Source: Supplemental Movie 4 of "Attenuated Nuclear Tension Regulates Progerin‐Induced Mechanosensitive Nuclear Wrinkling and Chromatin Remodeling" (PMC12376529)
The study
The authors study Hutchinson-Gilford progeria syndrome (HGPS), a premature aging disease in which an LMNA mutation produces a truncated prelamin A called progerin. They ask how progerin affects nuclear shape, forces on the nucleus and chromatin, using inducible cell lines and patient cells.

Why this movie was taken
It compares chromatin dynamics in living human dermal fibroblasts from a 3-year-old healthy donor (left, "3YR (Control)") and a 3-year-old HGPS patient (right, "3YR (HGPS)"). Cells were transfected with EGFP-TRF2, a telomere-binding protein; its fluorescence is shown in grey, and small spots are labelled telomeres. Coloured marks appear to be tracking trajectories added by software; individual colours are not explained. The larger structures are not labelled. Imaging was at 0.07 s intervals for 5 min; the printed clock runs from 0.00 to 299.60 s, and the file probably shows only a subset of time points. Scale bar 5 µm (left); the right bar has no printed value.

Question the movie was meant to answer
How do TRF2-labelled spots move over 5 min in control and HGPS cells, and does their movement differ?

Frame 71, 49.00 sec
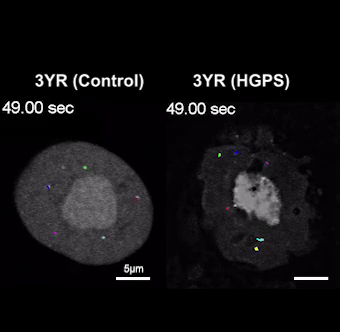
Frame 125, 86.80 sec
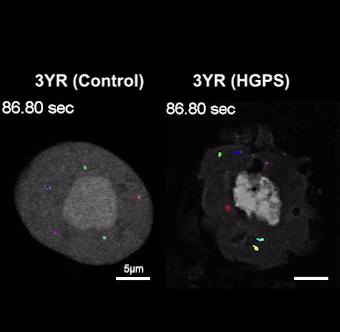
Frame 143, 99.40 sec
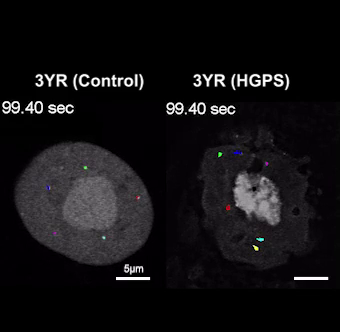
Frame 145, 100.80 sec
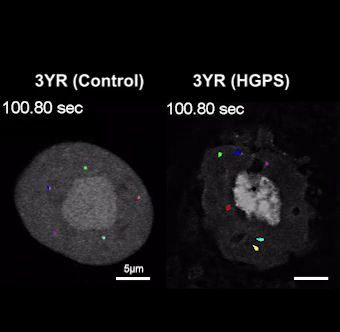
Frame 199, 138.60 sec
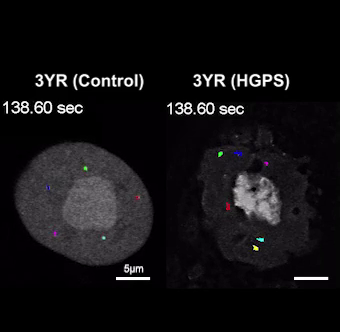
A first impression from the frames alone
Two telomeres take the same inward route about 90 s apart and end near the same perinucleolar foci. Seen: an untracked TRF2 focus travels about 1.8 µm inward between about 49 and 78 s and slows beside another faint focus near the nucleolus. A tracked telomere then hooks into the same ground (about 148-163 s) and advances in steps with pauses and a partial return until about 267 s. Its track spans about 3 µm and ends roughly 1-1.5 µm from those faint foci. Independent wandering in enlarged cages would not favour a shared path and end point. Inference: the two could lie on one relaxing chromatin stretch, follow a low-density channel between chromosome territories or beside the dark void next to the path, or be drawn toward other telomeres. Established elsewhere: dysfunctional, uncapped telomeres are more mobile, and progerin is linked to telomere damage, so a damage-driven search is an alternative to simple loss of lamin tethers. With only two events, coincidence remains possible.

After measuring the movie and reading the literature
Two progeria telomere spots retrace one route
In one cell from a child with progeria, two glowing spots thought to be chromosome ends ran along nearly the same 1–2 micrometre stretch about 95 seconds apart, and a third ran onward beyond it, but with one pair in one flat image a shared track is only a lead.

What cannot be tested comes first. There is one HGPS nucleus in one plane, with no depth, envelope, DNA, cytoskeleton or damage marker, and no other movie of the paper carries TRF2. The mechanism is therefore open.

The motion itself is there. An untracked TRF2 focus sits under the upper envelope for about 45 s, then runs 1.5 µm in 20 s towards the nucleolar flank. About 95 s later the telomere the authors tracked hooks into the same ground, moves 1.15 µm in 11 s, pauses, drifts back, and runs again at 202–224 s. Its positions lie a median 0.29 µm from the earlier path. Rotating one track matches that in 5% of orientations and rotating both in 2.9%, but this is one pair picked after it was seen.

The shared end point does not hold. The second focus stops over 1 µm short of the fainter perinucleolar focus, and that focus itself later runs 2 µm onward along the nucleolus, with a focus reappearing most of the way back. This third run continues the general line but does not retrace it: it stays 1.2 µm or more from both other paths. Two of three running foci share ground, not three.

Nuclear drift is excluded: the nucleolus moves 1 px at most, reference foci 0.16 µm and five control telomeres 0.41 µm at most in 20 s. An unguided linker ranks the corridor first within the HGPS panel, but in the noisier control panel it also returns links up to 2.77 µm, so it does not separate the two cells.

Of the proposed causes, one relaxing chromatin stretch fits poorly, since a neighbour stayed put during the first run and the one coincidence is not significant. Attraction to other telomeres fits poorly because the target left. The path is not dimmer than its surroundings. A fold or cleft is suggested by a faint band that starts below the shared stretch, which is weak evidence. Chance overlap or different depths is nearly as likely as a real route, and vesicles or aggregates remain possible.

The paper draws the second focus's track in Figure 6B and reports greater motion; it shows no track for the others. Faster telomeres without lamin A and directional telomere runs after damage are known. What remains new is one retraced stretch, seen once. Three-dimensional imaging of many nuclei with an envelope marker would settle whether it is real.

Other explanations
1. Chance overlap of two independently hypermobile foci, or paths at different depths: about 40–45%. For: one post hoc pair, blue starts about 1 µm from U, third run does not overlap. Against: rotation 2.9–5%. Depth is untestable.

2. One relaxing chromatin stretch, about 10%. Against: F moved within 0.15 µm while U ran; blue–U 14-s steps correlate at -0.41. For: blue's second run and V's coincide at 200–223 s, but r = 0.39 and 20% of circular shifts match it.

3. Low-density channel or edge of the void: untested. TRF2 haze on the path is 28.2 against 26.3–26.5 beside it, so not dim; haze is a weak proxy for DNA.

4. Attraction to other telomeres or damage-driven search: weak. Blue stops over 1 µm short and the supposed target left by 2 µm. Damage was not assayed in this cell.

5. Foci are TRF2 aggregates or vesicles in cytoplasm over or within a fold, about 15–20%, overlapping the best explanation. Puncta do lie in the blebs, and the authors track one.

6. Drift or nucleolar movement: rejected.

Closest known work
Nearest: PMC4560783 (passages read): GFP-TRF2 telomeres without lamin A change from slow anomalous to fast normal diffusion. Same label and lamin link; no directed runs or shared routes in passages read. PMC5876328 (passages read): oxidative damage increases directional telomere movement within a minute. Same kind of run; induced damage, no common path.

PMC2585561 (passages read): uncapped telomeres more motile but 'constrained non-directional'. PMC12174318 (passages read): Lmna loss increases envelope invaginations and microtubule-linked break mobility; a possible mechanism, other cells and loci. PMC6028458 (passages read): yeast breaks move along nuclear microtubules. PMC10104780 (opened, little relevant). PMC6861280, PMC4565980, PMC8222272: abstracts only, progerin and telomeres, not routes.

Left as new: two foci retracing one stretch at different times in one HGPS nucleus, seen once.

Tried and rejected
First draft's claim that three foci share one route: withdrawn, V's run does not overlap. Its suggestion that guided runs produce much of the paper's upward-curving mean squared displacement: dropped, not tested. Automatic red-channel tracking of blue jumped to U then F and was discarded; blue was refined around hand-set waypoints, so fine steps are approximate. V's forward track is unreliable after about 225 s; peak lists used instead. Low-threshold linking gave 269 mostly noise tracks; at stricter thresholds the control still yields long noise-like links. Control time-coded map is noise-dominated. Synchrony tests not significant. First crop missed the corridor.

